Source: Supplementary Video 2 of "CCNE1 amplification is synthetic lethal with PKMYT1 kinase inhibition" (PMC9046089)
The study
The authors look for weaknesses of cells with extra CCNE1 (cyclin E), as in some tumours, and study RP-6306, an inhibitor of PKMYT1, a kinase that negatively regulates CDK1.

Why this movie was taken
It is one of four films (parental or CCNE1-high cells, without or with RP-6306). This one shows CCNE1-high cells (clone C3) without RP-6306; the text describes the controls as DMSO-treated, though the caption does not say so. The cells are human FT282-hTERT fallopian tube cells with TP53 R175H. They express a PCNA chromobody fused to TagRFP (shown in grey), which reports where PCNA is; its pattern, with nuclear envelope breakdown as the mark of mitotic entry, is used to stage the cell cycle. Single panel, wide-field deconvolved, maximum projection of 7 sections 2 µm apart, one frame every 10 min for 23 h. Scale 0.330 µm per pixel as acquired; the file may be resized. The caption says the final frame is a fixed γH2AX (DNA damage marker) image of the same field. No clock or labels are seen in the two frames checked.

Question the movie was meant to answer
How do these cells progress through the cell cycle and divide without the inhibitor, and what is their γH2AX signal at the end?

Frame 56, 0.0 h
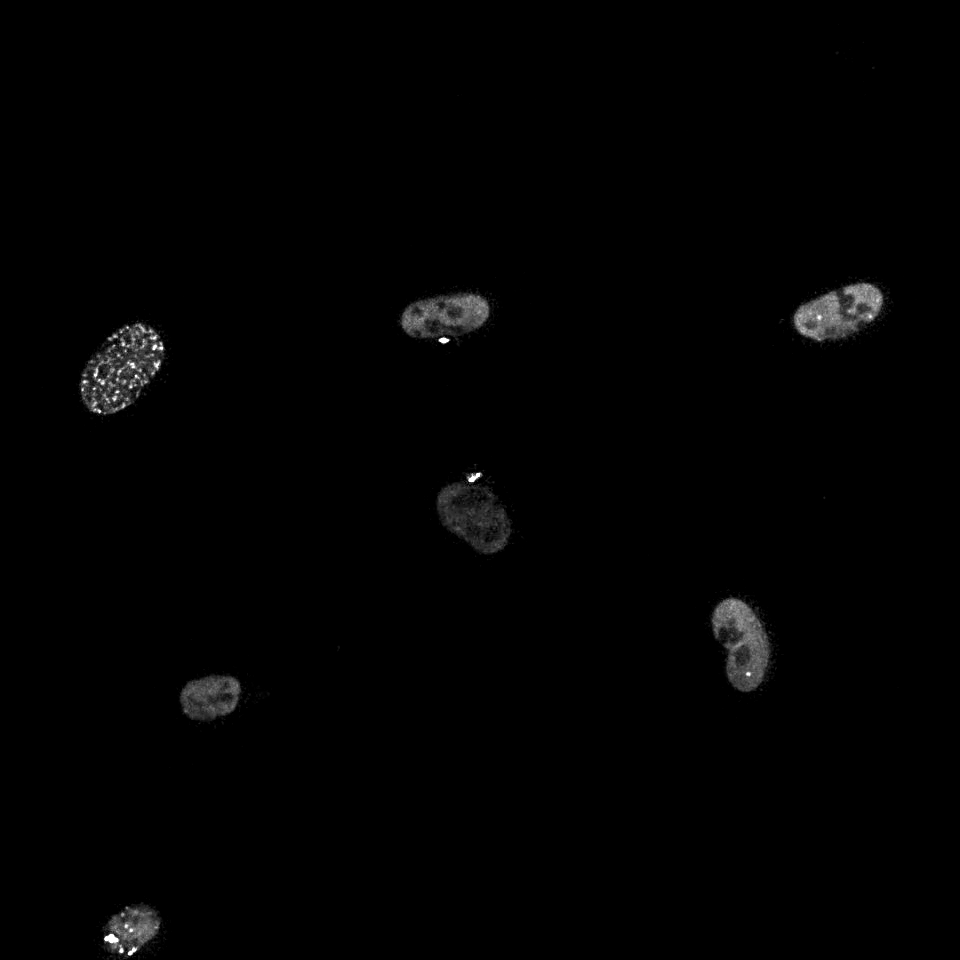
These fallopian tube cells are dividing asynchronously while carrying excess cyclin E, which drives CDK2 and pushes cells into DNA replication. PCNA is the sliding clamp that tethers DNA polymerases to the template. It is diffuse in G1 and G2 nuclei and gathers at replication sites in S phase, so the chromobody follows replication as it happens. When the nuclear envelope breaks down at mitotic entry, the nuclear pool spills into the cytoplasm. PKMYT1 normally holds cyclin B–CDK1 in check by phosphorylating Thr14 of CDK1 (PMC11962063), and that brake is intact here. Frames are 10 min apart, so this one lies about 9.2 h into the 23 h recording; the printed hours run about 1.7 times too fast, and durations below are counted in frames.

Seven nuclei stand out, all in interphase. The far-left one is replicating, with PCNA foci throughout, as in every earlier frame. Five others have smooth PCNA excluded from nucleoli. All five carried replication foci earlier and lost them between about 40 min and 3 h ago, so they are in G2. The bottom nucleus is finishing S phase: diffuse PCNA is rising around a few coarse spots and one large clump, the last late replication domains. The bright clumps just outside the central and upper-middle nuclei are different, probably chromobody aggregates.

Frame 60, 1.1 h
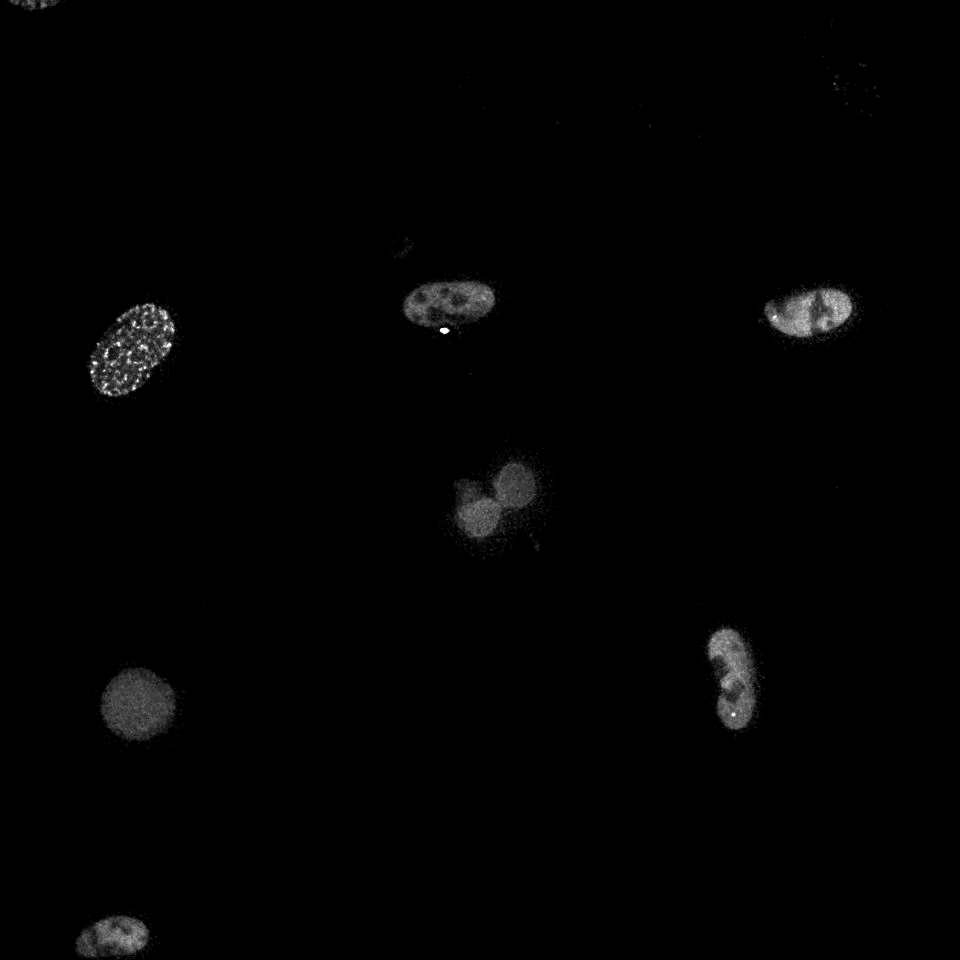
Two G2 cells enter mitosis in quick succession, and the first completes it, so these CCNE1-high cells can switch on cyclin B–CDK1 and divide with PKMYT1 active. By frame 57 the central cell has broken down its envelope, and PCNA evenly fills its rounded body. It splits in two between frames 58 and 59, so mitosis took only 10–30 min, at the short end for human cells (average about 45 min in other lines, PMC5077699) and no sign of arrest. Its daughters then tighten into small round bodies, either rounded cells or nuclei starting to re-import PCNA. The lower-left nucleus first compacts and brightens at frame 58, probably in prophase; by frame 59 PCNA fills the rounded cell, which is still undivided.

The far-left nucleus keeps dense replication foci. The bottom nucleus completes S phase within about 20 min: its remaining spots and large clump shrink away while smooth, diffuse PCNA rises, as expected when clamps unload from the last replicated domains, and it enters G2.

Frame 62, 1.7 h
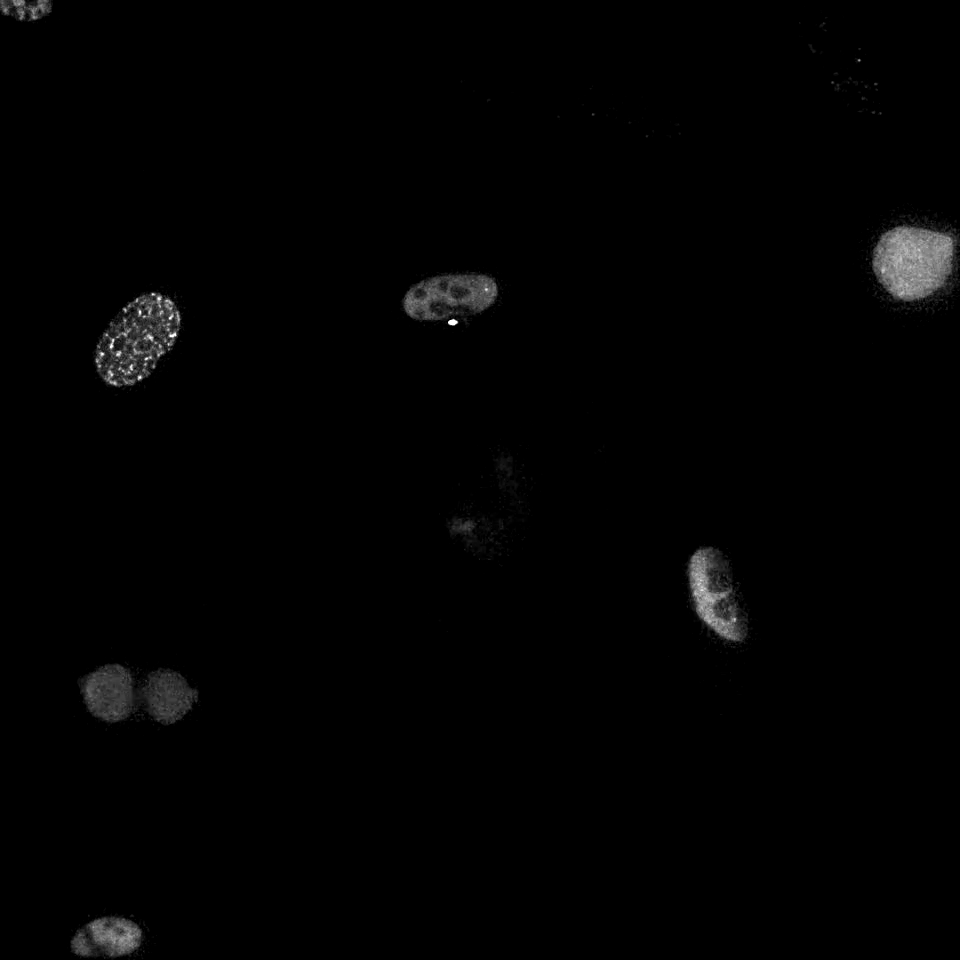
A third G2 cell commits to mitosis, and the lower-left cell finishes its own. In the upper-right cell, PCNA spills from an intact nucleus into a long, faint, still-spread cell body at frame 61, then concentrates as that body rounds up by frame 62. Envelope breakdown therefore precedes full rounding, which probably reflects adhesion loss and cortical tension driven by CDK1 and its partners. This cell had lost its replication foci about 1.4 h before breakdown, so the small specks that survive are more likely chromobody aggregates than unfinished replication sites. The lower-left cell divides between frames 61 and 62, 20–40 min after breakdown, again with no sign of prolonged arrest.

The central daughters fade to faint, spread-out patches. They are probably flattening, which thins the signal before their nuclei re-accumulate PCNA.

The far-left cell keeps its dense foci and continues replicating.

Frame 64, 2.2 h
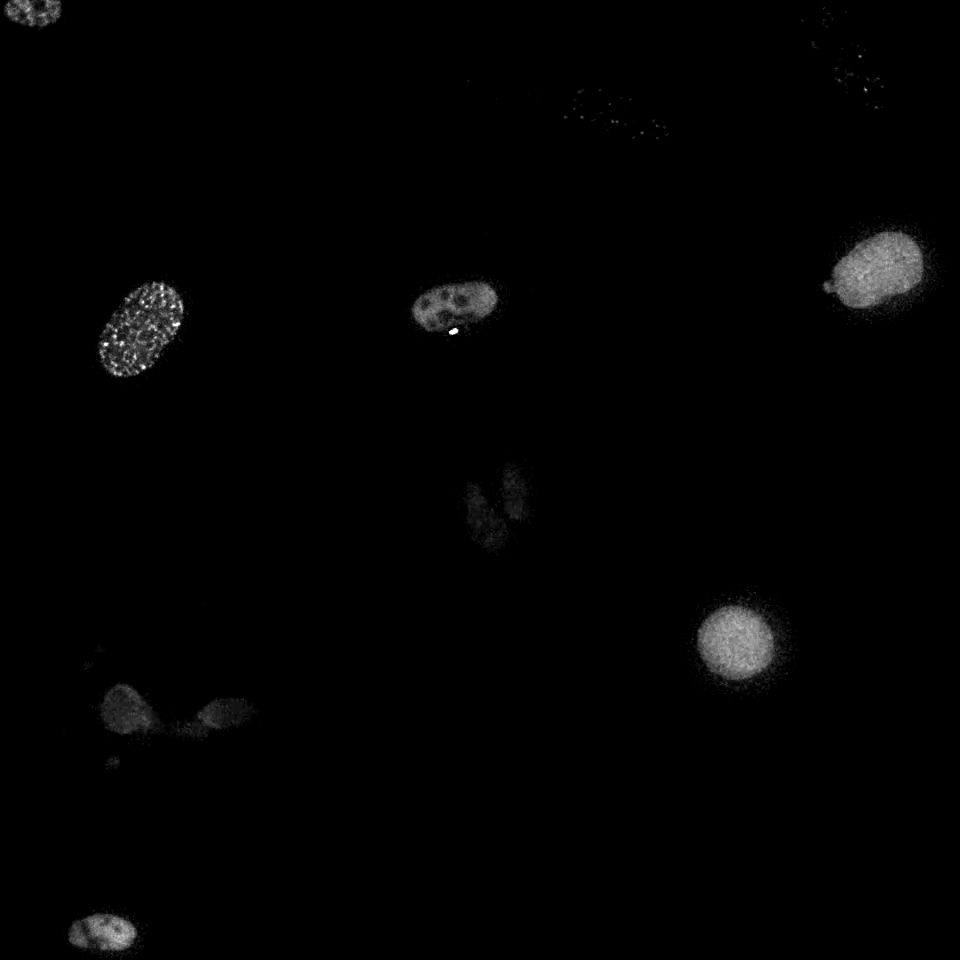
A fourth cell, at lower right, crosses the mitotic threshold. Its nucleus is intact, with clear nucleoli, at frame 62; by frame 63 PCNA fills a slightly oval cell, which is fully round by frame 64. It had finished replicating about 2.2 h earlier, so it passed through a G2 of ordinary length for human cells (about 2 h in HeLa by the same kind of reporter, PMC3447815). Four of the seven original cells have now entered mitosis, though seven is too few to give a rate.

The upper-right cell elongates by frame 64, with shallow indentations and a small bleb at one end. This is probably anaphase with a furrow starting, the bleb perhaps relieving pressure as the middle contracts. It is 30–40 min past envelope breakdown, again without obvious arrest.

The central daughters now show two faint but defined elongated nuclei, which supports PCNA re-import in early G1. The lower-left daughters move apart and flatten, with faint cytoplasm between them. Dense foci show that the far-left nucleus is still replicating.

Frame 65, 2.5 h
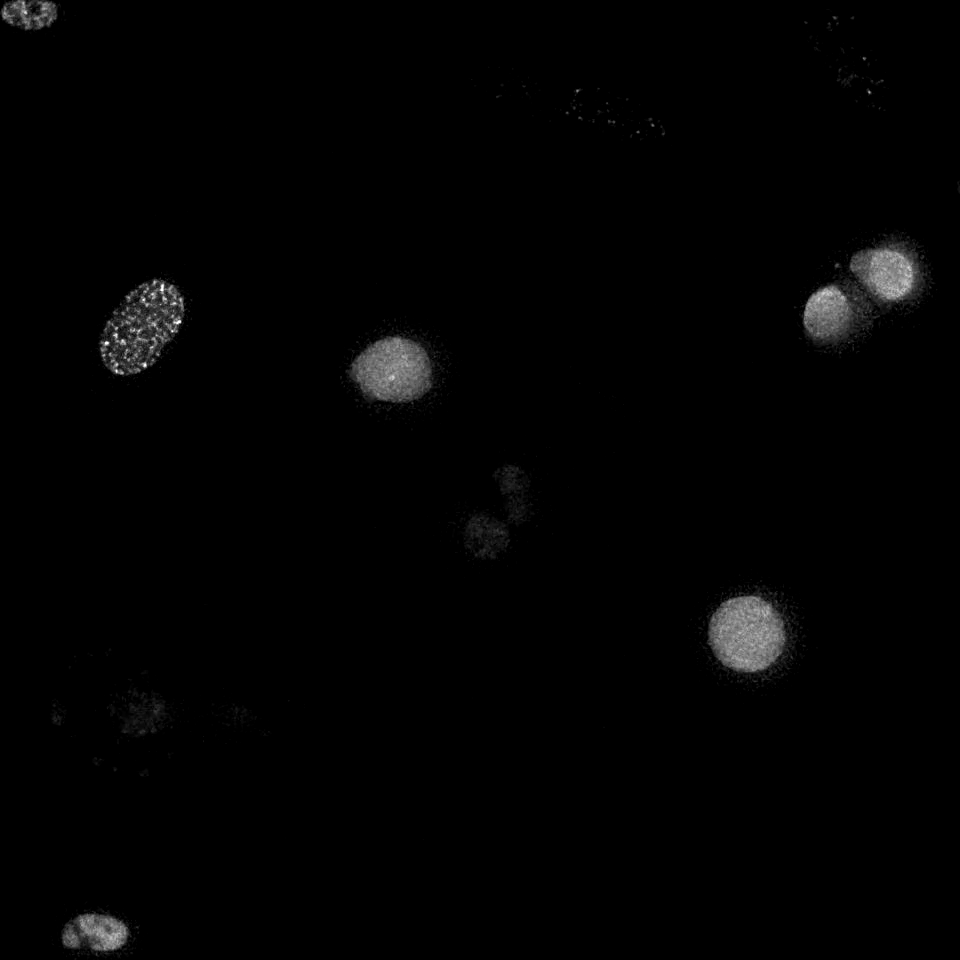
A fifth original cell enters mitosis, the upper-middle one, about 2.2 h after its last replication foci disappeared. Its nucleus still excluded PCNA from its nucleoli at frame 64; by frame 65 the envelope has opened and PCNA fills a nearly round body. That body lies well away from the old nuclear position, by almost its own diameter, probably because the cell retracted toward its remaining adhesions as it rounded. A small speck persists in it, probably what remains of the bright clump beside the nucleus, again favouring an aggregate.

The upper-right cell has divided in two, confirming that the elongation at frame 64 was anaphase or early cytokinesis. Its mitosis lasted 30–50 min. The lower-right cell remains round, but only 20–30 min after breakdown, so this is not a delay.

The central daughters keep two faint, compact nuclei, which shift and round slightly as the cells spread in G1. The lower-left pair dims further as they probably flatten. The far-left nucleus is still replicating.

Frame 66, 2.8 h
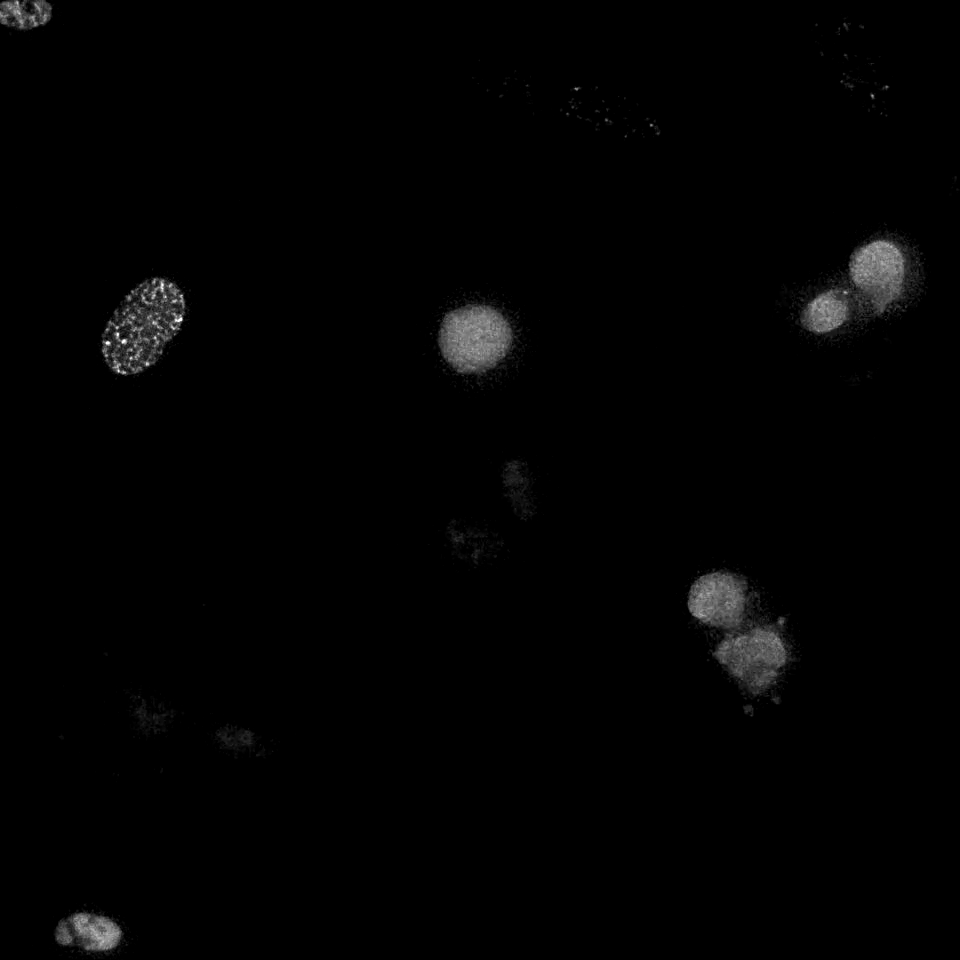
The lower-right cell completes anaphase and splits in two, the fourth division of this stretch of film, 20–40 min after its envelope broke down. This again argues against prolonged mitotic arrest in these CCNE1-high cells. One daughter is smooth and round, while the other is irregular with small surface blebs. Blebs are common around cytokinesis in other cells, where actomyosin tension pushes cytoplasm out through weak cortex, so they need not mean cell death.

The upper-middle cell becomes a smooth sphere and swings back about halfway toward its old nuclear site, so the displacement during rounding was brief, probably a recoil as adhesions let go unevenly. It is at most 20 min into mitosis. Its speck is no longer seen, so the aggregate may have dispersed or left the imaged volume.

The upper-right daughters remain compact and bright. The older daughter pairs are still faint. The far-left nucleus keeps replicating, and the bottom nucleus stays intact in G2, with diffuse PCNA excluded from its nucleoli. These two are the only original cells yet to enter mitosis.

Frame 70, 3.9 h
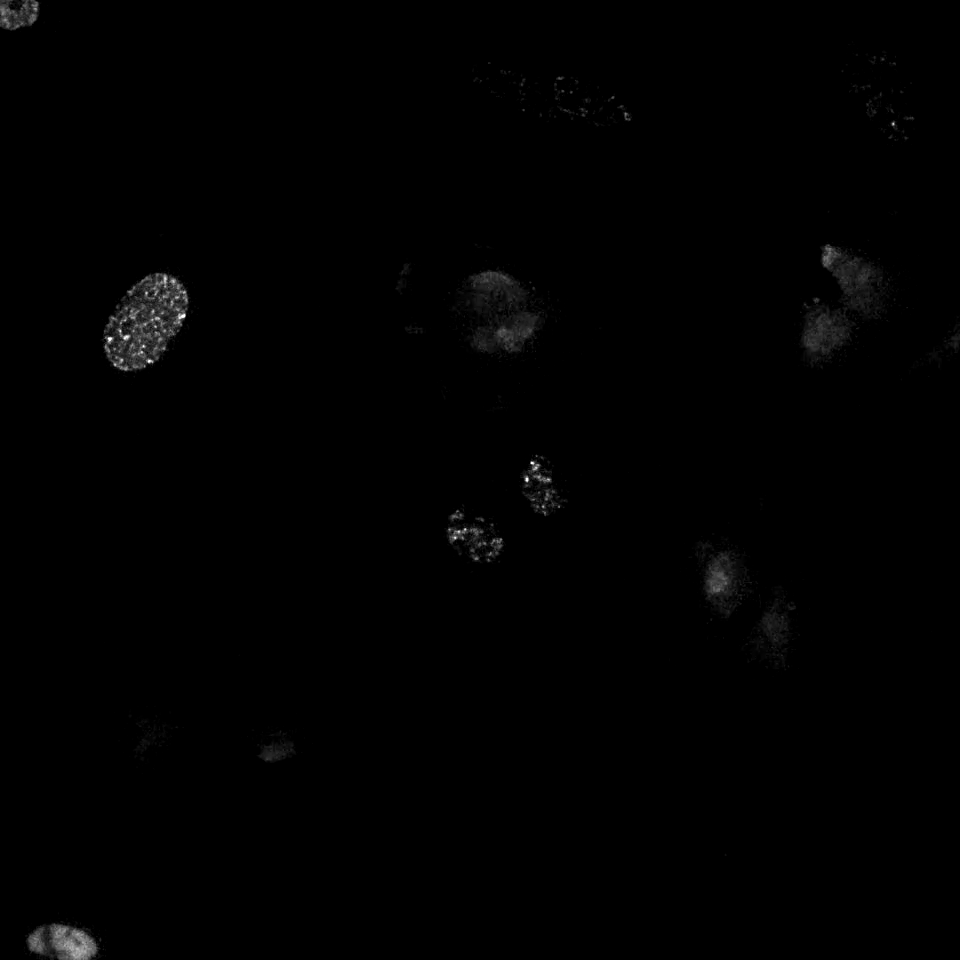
The central daughters have entered S phase very soon after birth, as expected if excess cyclin E brings CDK2 activity forward and shortens G1. Both sisters gain PCNA foci together: clusters appear by about frame 68 and become many bright spots by frame 70, filling both nuclei as clamps load at replication sites. They were born between frames 58 and 59, so G1 lasted only about 1.5 h. In the companion film of parental cells, daughters take roughly 4.6–9.3 h, which supports an effect of cyclin E, although few cells are compared. A truncated G1 was also measured in other human epithelial cells overproducing cyclin E (PMC8860095).

The upper-middle cell divides by frame 67, 10–30 min after envelope breakdown. Its daughters then press together and spread, leaving a thin process that probably retracts. The lower-right daughters lose their blebs and flatten, which argues against death; one shows a brighter centre, probably a nucleus re-importing PCNA. The far-left cell is still replicating, and the bottom cell has not entered mitosis.

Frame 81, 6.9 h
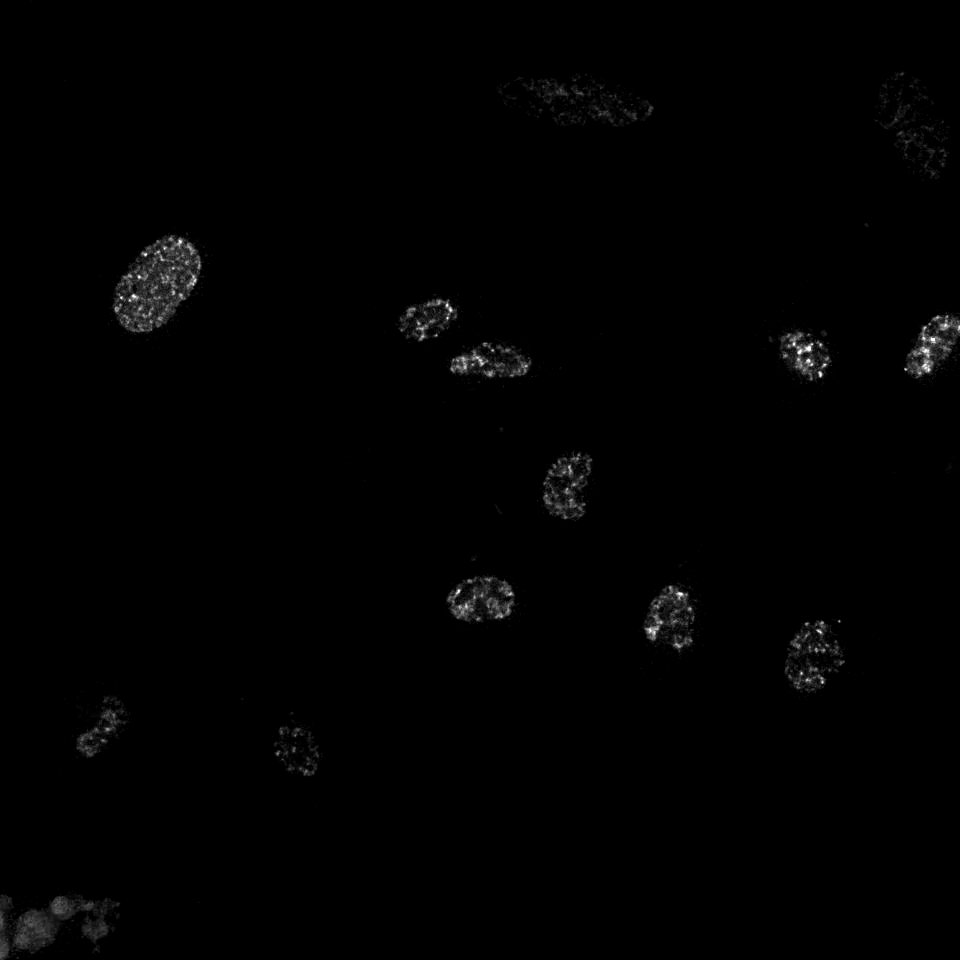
All five daughter pairs are now replicating, so the rapid return to S phase seen in the central sisters is general here. The newer daughters first form diffuse nuclei, by frame 72 in the clearest cases, then gather PCNA into foci at about frames 73–76 as clamps load. Sisters start nearly together, which suggests the timing is largely inherited from the mother. G1 lasts only about 1.3–2 h. Excess cyclin E–CDK2 probably drives this; mutant TP53 alone is unlikely to, since the parental cells carry the same mutation and spend several hours in G1. The central nuclei enlarge as they keep replicating.

The bottom cell enters mitosis between frames 74 and 75, roughly 3 h after finishing S phase. While it is round, a thin straight line across it excludes PCNA at frames 77–79, probably a metaphase plate seen edge-on. It is still round at frame 80 and a cluster of lobes at the field edge by frame 81, so about 50–70 min passed before it divided or broke up, somewhat longer than the others. The lobes could be blebbing during cytokinesis or fragmentation in death. The far-left nucleus keeps its dense foci, 13 h into the recording, and is the only one of the original seven not to enter mitosis.

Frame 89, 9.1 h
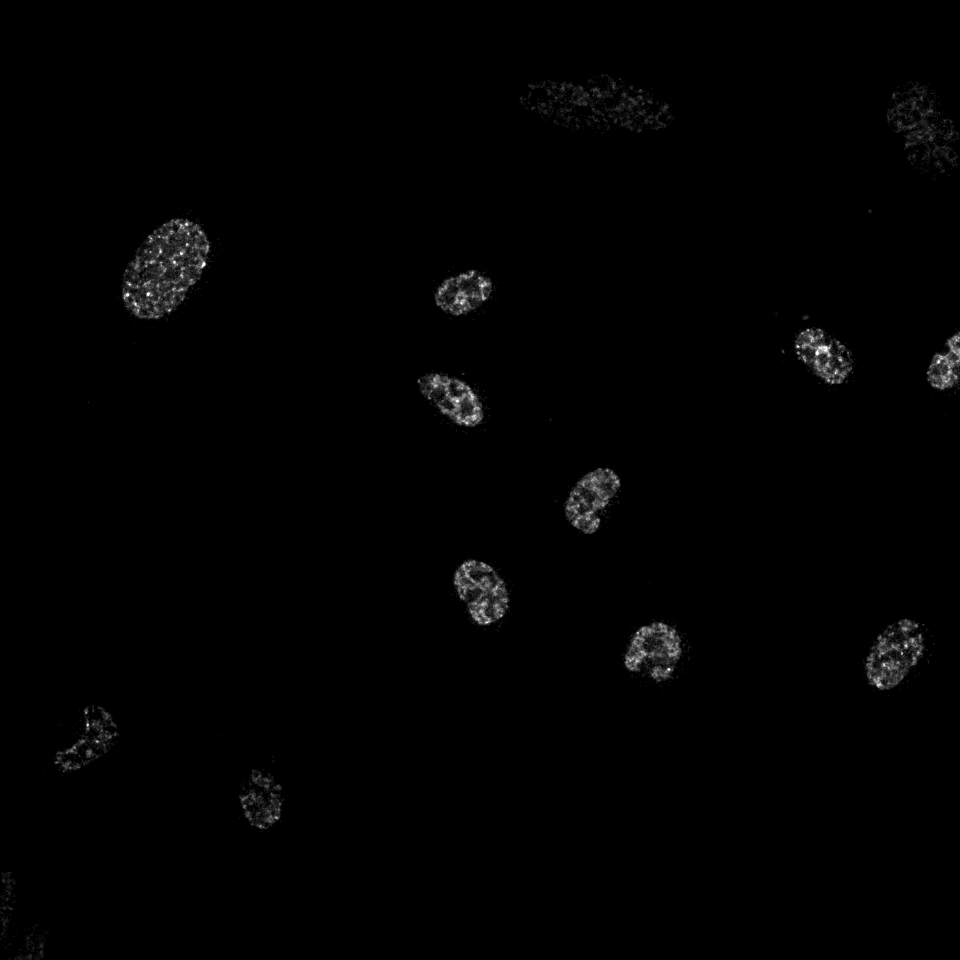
The ten daughter cells stay in S phase throughout. Their PCNA shifts from separate bright foci on a dark background to a finer, denser network around the dark nucleoli, clearest in the central and lower-right nuclei. More replication sites may now be active, or more unloaded PCNA may be filling the nuclei; this view cannot separate them. The central sisters have been replicating for about 3.5 h, well short of a full S phase, and no nucleus shows the smooth PCNA expected of G2. A fast G1 is therefore not followed by immediate mitosis here, as expected with the brake on CDK1 intact.

The bottom cell's lobes gather into one or more spreading bodies that fade by about frame 85, and two faint, speckled patches occupy the corner by frame 89. These are probably flattening daughters, which favours blebbing during division over death, although the field edge cuts them off.

The far-left nucleus still has foci, as it has in every frame for nearly 15 h, now with sparser bright spots standing out. It may be progressing slowly, perhaps because of replication stress or extra DNA in this large nucleus.

